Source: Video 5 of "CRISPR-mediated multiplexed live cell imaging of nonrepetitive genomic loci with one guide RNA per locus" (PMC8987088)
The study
The authors develop Casilio imaging, in which dCas9 and one guide RNA carrying many binding sites for fluorescent proteins mark a nonrepetitive DNA site in living cells. They use it to follow distances between pairs of sites with and without the cohesin subunit RAD21.

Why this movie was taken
Human HCT116/RAD21-mAID cells were treated with auxin for 24 h before imaging to degrade RAD21; untreated cells are in a separate movie. Clover (green) and iRFP670 (red) each mark one end of a chromatin interaction connecting two super-enhancers. Top, left to right: Clover, iRFP670, merge (scale bar 5 µm), then enlargements of the blue, orange and yellow boxes (scale bars 1 µm). Bottom: distance within each boxed pair (y, µm) against time (x, min), line colours matching the boxes. Images are maximum projections of Z-series, deconvolved and level-adjusted to show only the spots; 15 s apart, 0 to 5 min.

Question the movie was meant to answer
How far apart are the two labelled loci in each pair after auxin treatment, and does this change over time or differ between pairs?

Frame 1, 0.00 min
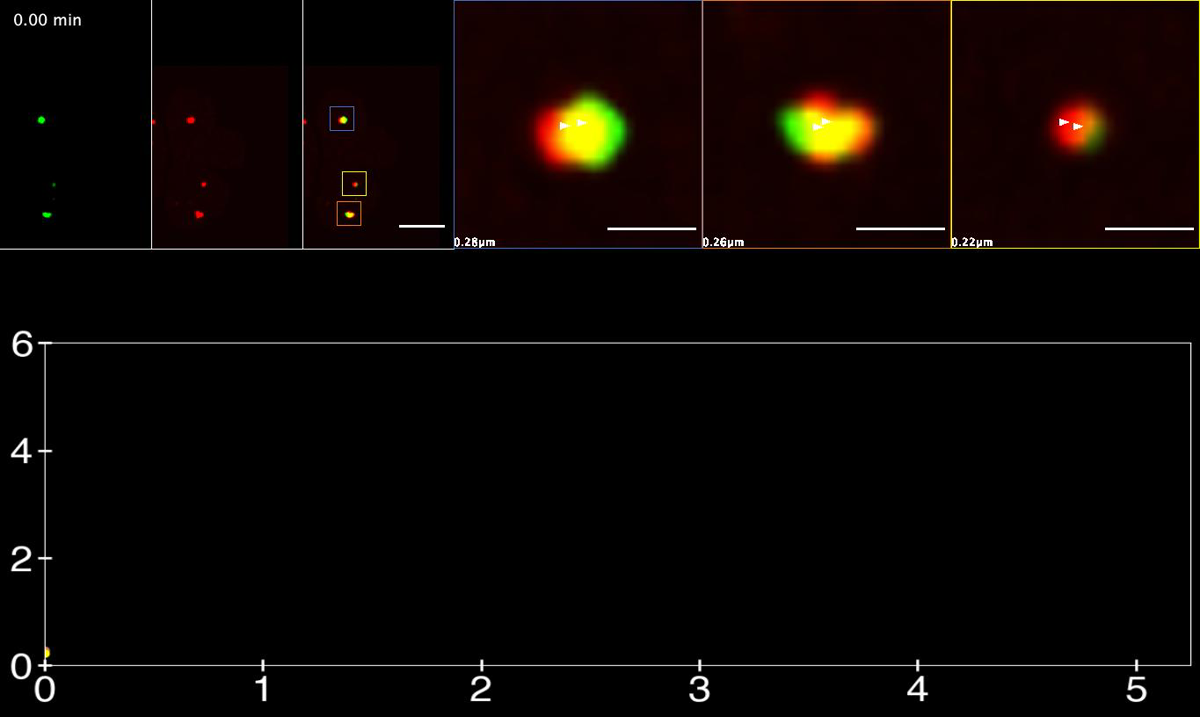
Each boxed pair marks the two ends of a chromatin interaction joining two super-enhancers in living HCT116 cells. At each end, dCas9 and one guide RNA bind a nonrepetitive site, and the guide's many protein-binding sites gather enough Clover or iRFP670 to make a visible spot. In other work, cohesin, a ring complex that needs RAD21, extrudes chromatin into loops, often stopping at CTCF sites, and so brings distant sites together. Here 24 h of auxin should have destroyed RAD21-mAID, though the frame does not show RAD21 itself. Faint diffuse iRFP670 outlines what looks like one nucleus about 15 µm long with three lobes: the first pair lies in one lobe, the second and third in another. HCT116 cells that lose RAD21 often fail mitosis and form such multilobed nuclei, mostly with four copies of each chromosome (PMC7708632), so cohesin function has probably been lost, although touching nuclei could look similar. The test is whether the ends now drift apart, fluctuate more, or differ between pairs.

At the start all three pairs are close, at 0.28, 0.26 and 0.22 µm, with overlapping but offset signals. The distances include depth: the second pair's markers lie only about 0.11 µm apart in the projection. Chance encounters of a flexible polymer, or contacts between super-enhancers that do not need cohesin, could explain this closeness; one time point cannot separate them. The second pair's spots are lobed, perhaps from replicated or moving loci, and the third pair is dim, especially in Clover, probably from weaker label occupancy or an off-focus position.

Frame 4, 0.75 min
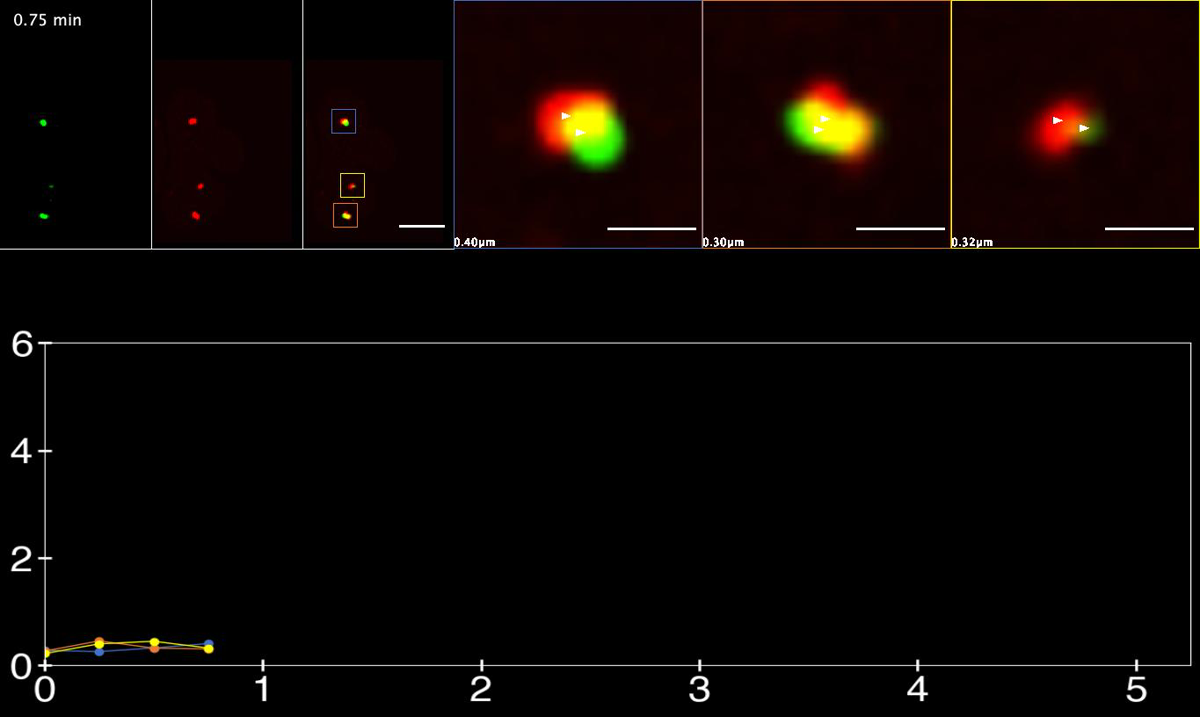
The linked ends jostle within a few tenths of a micrometre, with no sustained separation. The first pair goes 0.28, 0.25, 0.32, 0.40 µm; the second jumps to 0.45 and falls back to 0.30; the third rises to 0.45 and returns to 0.32. The pairs peak at different times and the ends shift around each other, so whole-nucleus drift cannot explain this. Thermal and ATP-dependent motion of a tethered chromatin fibre probably does, although localisation error, or motion between channel exposures, could account for part of each step.

The second pair's iRFP670 signal resolves into two lobes at 0.25 min, favouring two nearby copies, perhaps replicated sisters, over blur; one distance then simplifies a more complex arrangement. In the third pair, the ends briefly stop overlapping, then overlap again. So proximity probably needs no continuous RAD21-dependent hold over these 45 s, but residual cohesin cannot be excluded, nor can this show whether RAD21 loss changed the motion.

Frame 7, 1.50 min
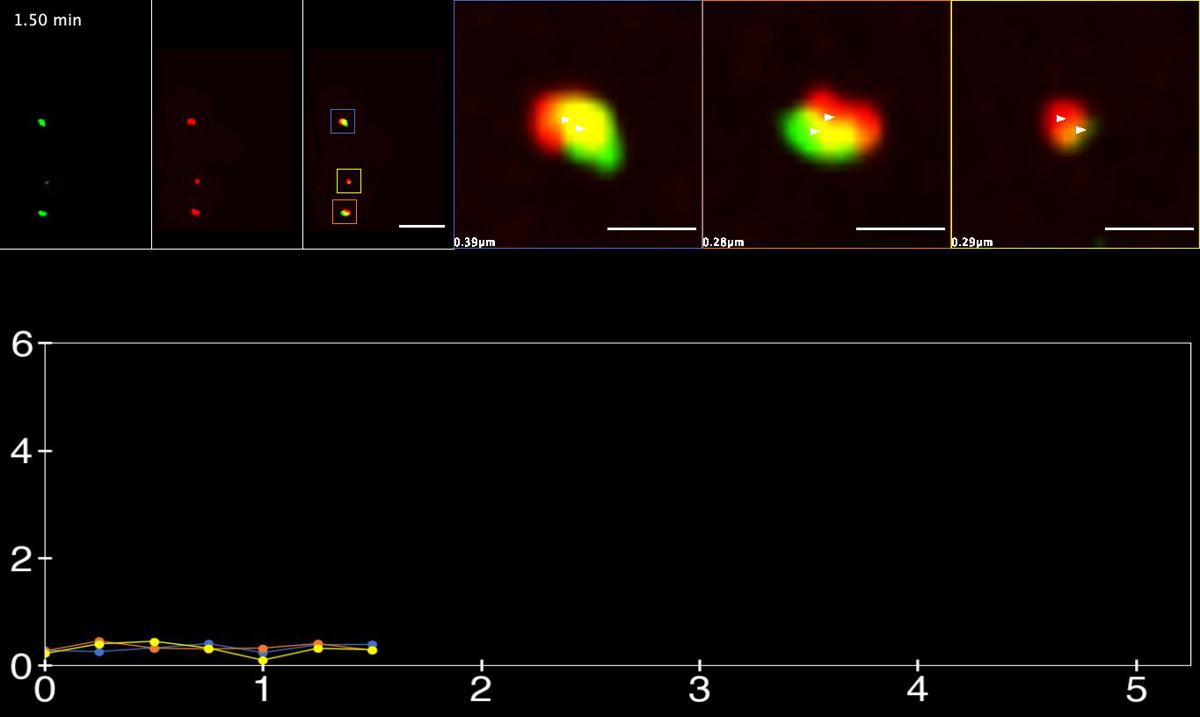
The three pairs stay in the same narrow range, with one brief close approach that the chromatin does not hold. The third pair falls from 0.32 to 0.09 µm at 1.00 min, its weak Clover signal lying almost wholly within the iRFP670 spot, then reopens to 0.32 µm by the next exposure. Probably the linked ends wandered together and apart; any bridge lasted less than 30 s, the time between the open exposures on either side. This distance is the least certain, because the position assigned to the dim Clover locus sits more than 0.1 µm from its visible spot in the later exposures. Even 0.09 µm would not prove molecular contact.

The first pair also dips to 0.24 µm at 1.00 min and returns to about 0.39 µm as its Clover signal lengthens from round to tailed, so that locus probably stretches or has two unresolved copies. The second pair varies between 0.28 and 0.40 µm; its iRFP670 stays lobed, supporting replicated sisters without proving them. No lasting difference between pairs has appeared.

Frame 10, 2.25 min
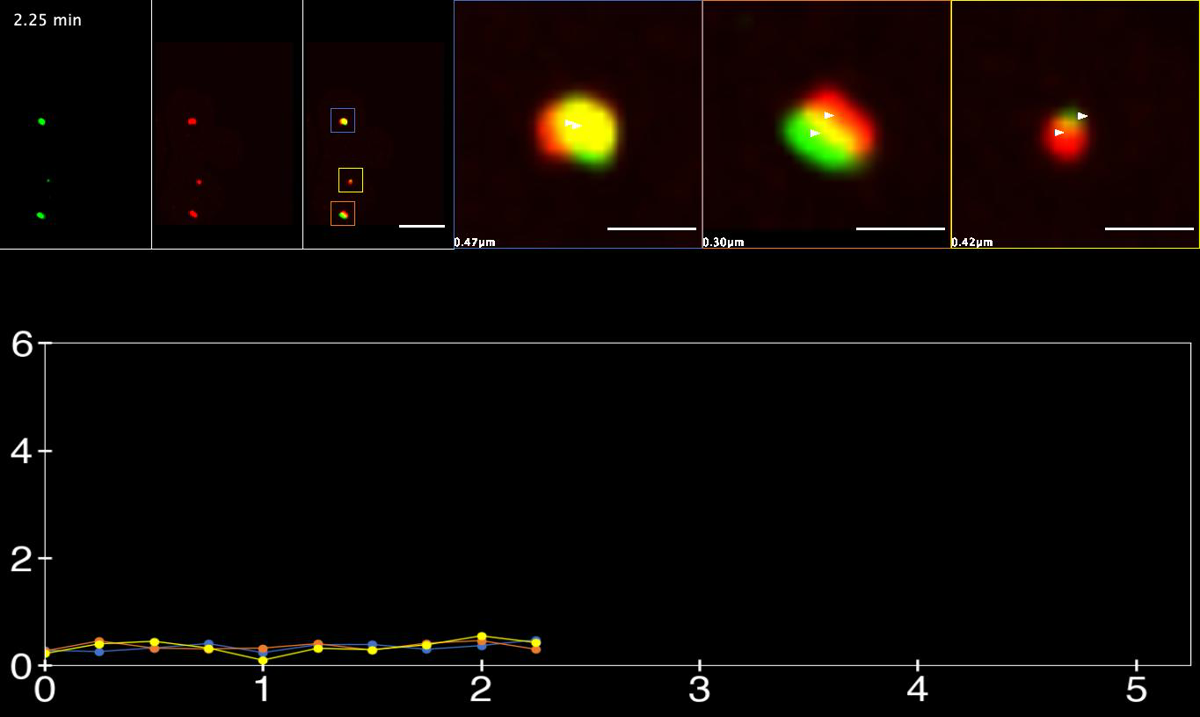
The linked ends keep wandering without escaping each other. In the third pair they separate over two exposures, from 0.29 to 0.38 to 0.55 µm, the widest yet, as the Clover locus swings around its partner until the signals barely touch; by 2.25 min they overlap again at 0.42 µm. The visible gap at 2.00 min is nearer 0.3 µm in the plane, so depth and the uncertain position of the dim Clover locus supply part of that peak. The second pair also opens to 0.46 µm and recoils to 0.30 µm. Such returns fit a linked, flexible fibre, probably without a lasting bridge, though slower separation could still follow.

The first pair reaches 0.47 µm while its markers lie only about 0.1 µm apart in projection, so its ends are then separated mainly in depth, a direction usually localised less precisely. The first pair's Clover tail has retracted, and the second's iRFP670 lobes, distinct at 2.00 min, now nearly merge: probably nearby copies or stretched chromatin rearranging. No pair yet stands apart.

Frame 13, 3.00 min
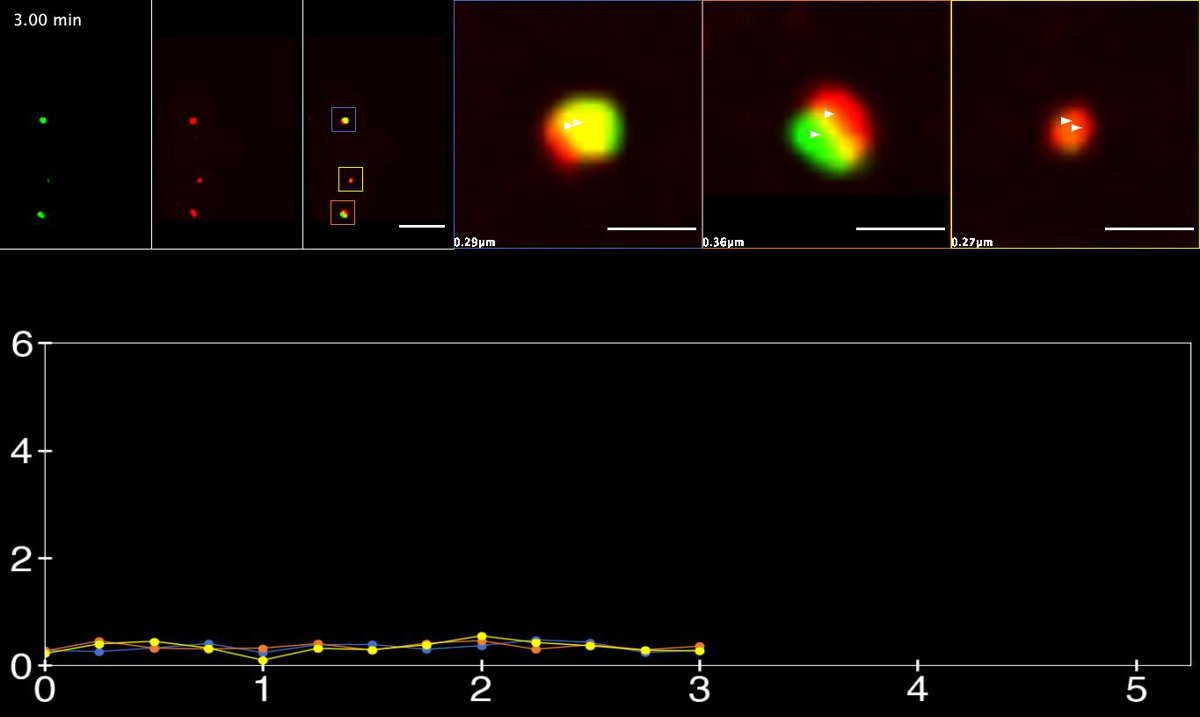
The linked ends close up again after their widest excursion, leaving all three pairs at 0.27–0.36 µm. The third pair shrinks from 0.42 through 0.36 and 0.28 to 0.27 µm, continuing its fall from the 0.55 µm peak. Its approach is not a straight pull inward: by 2.50 min the Clover locus lies on the other side of its iRFP670 partner, and by 2.75 min the signals overlap almost fully. The ends thus shift by roughly 0.4–0.5 µm relative to each other in 15 s while their distance barely changes, so distance alone understates their mobility. The fibre probably relaxed and tumbled, though the dim Clover spot leaves this uncertain.

The first pair's separation, mostly in depth at 2.25 min, turns sideways at 2.50 min (0.43 µm), then drops to 0.23 µm, as expected of a pair tumbling in three dimensions. The second pair's elongated loci stay side by side at 0.29–0.38 µm, as paired sisters might. Chromatin can evidently re-approach after auxin treatment, but remaining cohesin is still possible.

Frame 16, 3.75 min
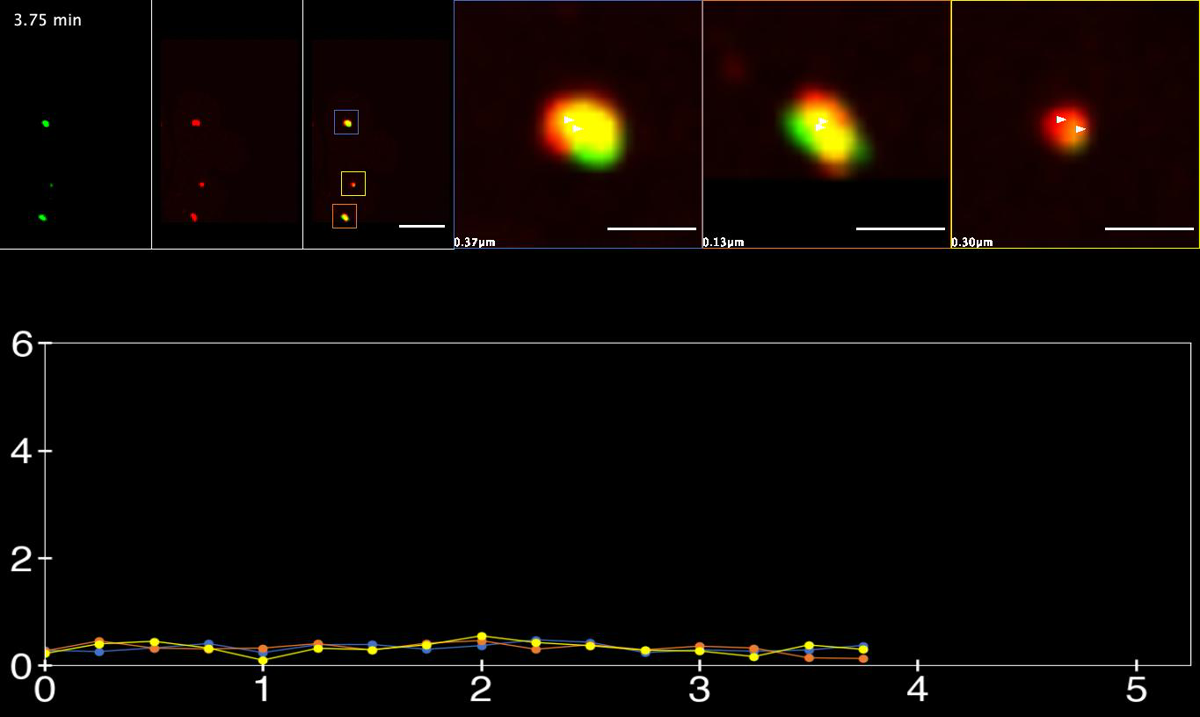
The second pair's ends draw together and, for the first time in the movie, a close approach outlasts one exposure. They lie side by side at 0.36 and 0.32 µm, then drop to 0.14 µm within 15 s and remain at 0.13 µm at 3.75 min, below anything this pair showed before. Both loci stay elongated while their signals come to overlap along much of their length, as if the chromatin between them had folded, although the fold itself is not visible. The image edge cuts the iRFP670 locus at 3.50 min, which could shift its measured centre, but the locus is nearly complete at 3.75 min and still close. A short-lived cohesin-independent contact, residual cohesin or chance could each explain this.

The third pair shows how briefly closeness can last: it falls to 0.16 µm, reopens to 0.38 µm with Clover on another side of iRFP670, then overlaps again at 0.30 µm. The first pair changes least, at 0.26–0.37 µm.

If the elongated loci are sister copies, something other than cohesin must be keeping them together. Intertwined DNA could; in Drosophila, sisters stay aligned in G2 with little or no cohesin (PMC4991795). A single stretched locus remains possible.

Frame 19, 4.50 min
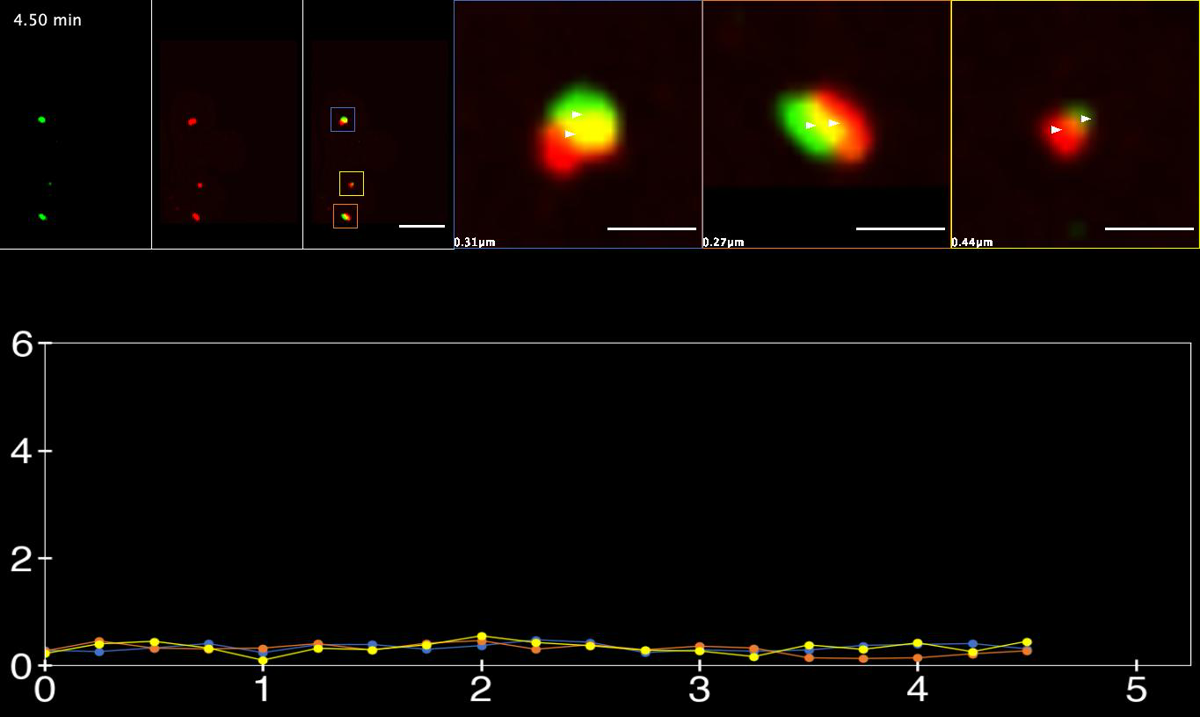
The second pair's close approach relaxes: its ends stay within 0.14 µm from 3.50 to 4.00 min, then part through 0.21 to 0.27 µm. The image edge cuts the iRFP670 locus at 4.00 min, as at 3.50 min, so the 3.75 min value is the firmest of the three. By 4.50 min the two elongated loci lie side by side again, but only at the lower end of the range they covered in the first three minutes. Either a short-lived contact released or the fibre simply lingered in a compact fold; the gentle reopening cannot tell these apart.

The first pair's iRFP670 locus spreads into two lobes flanking Clover at 4.25 min, then one lobe dominates. Two replicated copies or a stretched locus could produce this, so its single distance (0.37–0.40, then 0.31 µm) may also simplify a multi-part arrangement.

The third pair swings most, 0.30, 0.42, 0.25 and 0.44 µm, but its faint Clover spot does not follow those values: it overlaps its partner at 4.00 min, when the distance is long, and stands out at the partner's edge at 4.25 min, when it is short. Depth or localisation error must therefore supply much of this swing. All pairs still remain below 0.6 µm, so nothing yet shows lasting separation after auxin treatment.

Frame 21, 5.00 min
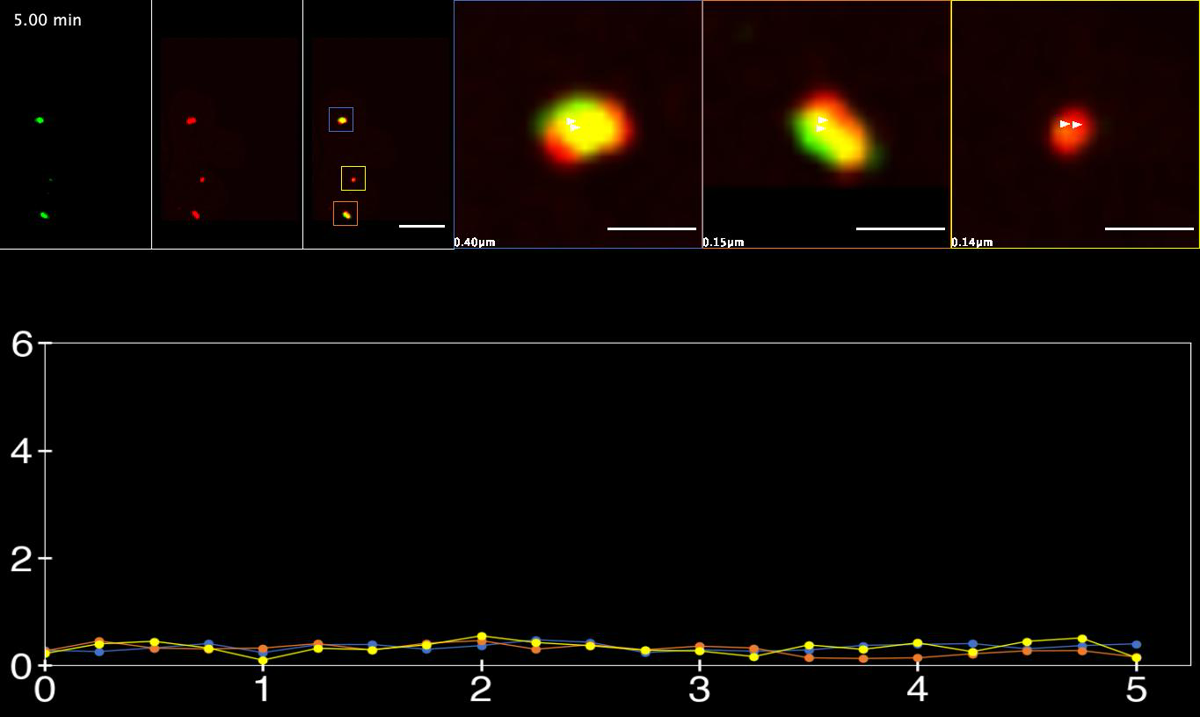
The linked ends finish the movie close together and still changing their geometry. The third pair opens to 0.51 µm with its faint Clover locus at the partner's edge, then collapses to 0.14 µm within 15 s as Clover becomes almost lost within the iRFP670 spot. The Clover signal has fallen to well under half its starting strength, through bleaching, label loss or movement out of focus, so localisation error may inflate that step. The second pair holds at 0.27 µm, then returns to 0.15 µm with its elongated loci overlapping and clear of the image edge. It has stayed at or below 0.27 µm since 3.50 min, after averaging 0.35 µm before, so its ends may have settled into a closer arrangement. The first pair widens to 0.40 µm although its markers nearly coincide, again a separation mainly in depth, with iRFP670 flanking Clover on both sides. A compact Clover speck without iRFP670 appears about 0.9 µm from the first pair at 4.75 min and is gone at 5.00 min; it is probably a drifting cluster of unbound label.

Over 5 min, all pairs stay between about 0.09 and 0.55 µm without progressive separation. The untreated movie of a RAD21-independent loop, presumably this one, shows two pairs holding at about 1.5–1.85 µm, so auxin treatment has clearly not driven these ends apart and may have left them closer. One field per condition cannot establish that, and RAD21 itself is not shown.

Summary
In auxin-treated HCT116 cells, dCas9–guide complexes mark the two super-enhancer ends of a chromatin interaction. Elsewhere, cohesin extrudes such DNA into loops; here RAD21 should be depleted, though the movie does not show it. Diffuse iRFP670 faintly outlines what looks like one three-lobed nucleus holding all three pairs. Each pair behaves as two ends of a linked, constantly moving fibre. At 0.00 min the ends lie 0.22–0.28 µm apart. The third pair closes to 0.09 µm at 1.00 min, opens to 0.55 µm at 2.00 min, then shrinks to 0.27 µm by 3.00 min, with its Clover locus changing sides. The second pair ranges over 0.26–0.46 µm until 3.25 min, stays within 0.14 µm from 3.50 to 4.00 min, and does not exceed 0.27 µm afterwards, ending at 0.15 µm. The first pair fluctuates between 0.23 and 0.47 µm, sometimes mainly in depth. No pair escapes its partner. Thermal and ATP-driven motion of linked chromatin probably explains this. Localisation error contributes, especially for the third pair, whose assigned Clover position strays about 0.15 µm from its visible spot.

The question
The movie answers the descriptive question for these three pairs. Their ends stay about 0.1–0.55 µm apart from 0.00 to 5.00 min, fluctuating between exposures without progressive separation. The third pair appears to swing most, but part of that is measurement error; the second becomes closer in the last 1.5 min (mean 0.19 µm, against 0.35 µm before); the first is steadiest. The paper's other movies give a comparison. Two untreated pairs of a RAD21-independent loop, presumably this one, hold at about 1.5–1.85 µm, whereas at the IER5L promoter and super-enhancer untreated pairs lie about 0.6–1.2 µm apart and auxin-treated ones about 2.1–3.0 µm. The method can therefore show wide separation in auxin-treated cells, and it does not do so here. These ends probably need little RAD21 to stay near each other, and may come closer without it. Each condition is a single field, however, so cell-to-cell variation, altered nuclear shape or residual cohesin is not excluded; about 4% of cells escaped depletion in a related line (PMC7708632).

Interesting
First, the second pair's late closeness could be a cohesin-independent contact between super-enhancers or a compact fold. Confidence is low: it is one pair, and the image edge cuts its iRFP670 locus at 3.50 and 4.00 min, though not at 5.00 min. Faster, longer imaging could compare dwell times with a polymer model, with and without acute BRD4 or Mediator loss.

Second, loci in the first and second pairs split or elongate (0.25 and 4.25 min; 3.00–5.00 min). They could be replicated sisters or stretched chromatin; confidence in multi-part structure is moderate, in sisters low. A PCNA replication marker, or G1-arrested cells, would help decide. If they are sisters, centroid distances hide individual contacts.

Third, three pairs lie within about 10 µm although HCT116 is near-diploid, and the nuclear outline has three lobes. In a related RAD21-degron line, cohesin loss makes cells fail mitosis; after 30 h of auxin about 60% have multilobed nuclei, against 2% of controls, and most such nuclei hold four copies of each chromosome examined (PMC7708632). That would explain both the extra pair and the shape, and would be indirect evidence that cohesin was lost. Confidence is moderate, because touching nuclei could look alike. The third pair's Clover signal is at least eight times weaker than its neighbours', too much for copy number alone, so poor labelling or depth probably contributes. A DNA stain, DNA FISH for copy number and a RAD21 stain in the same cells would settle it.

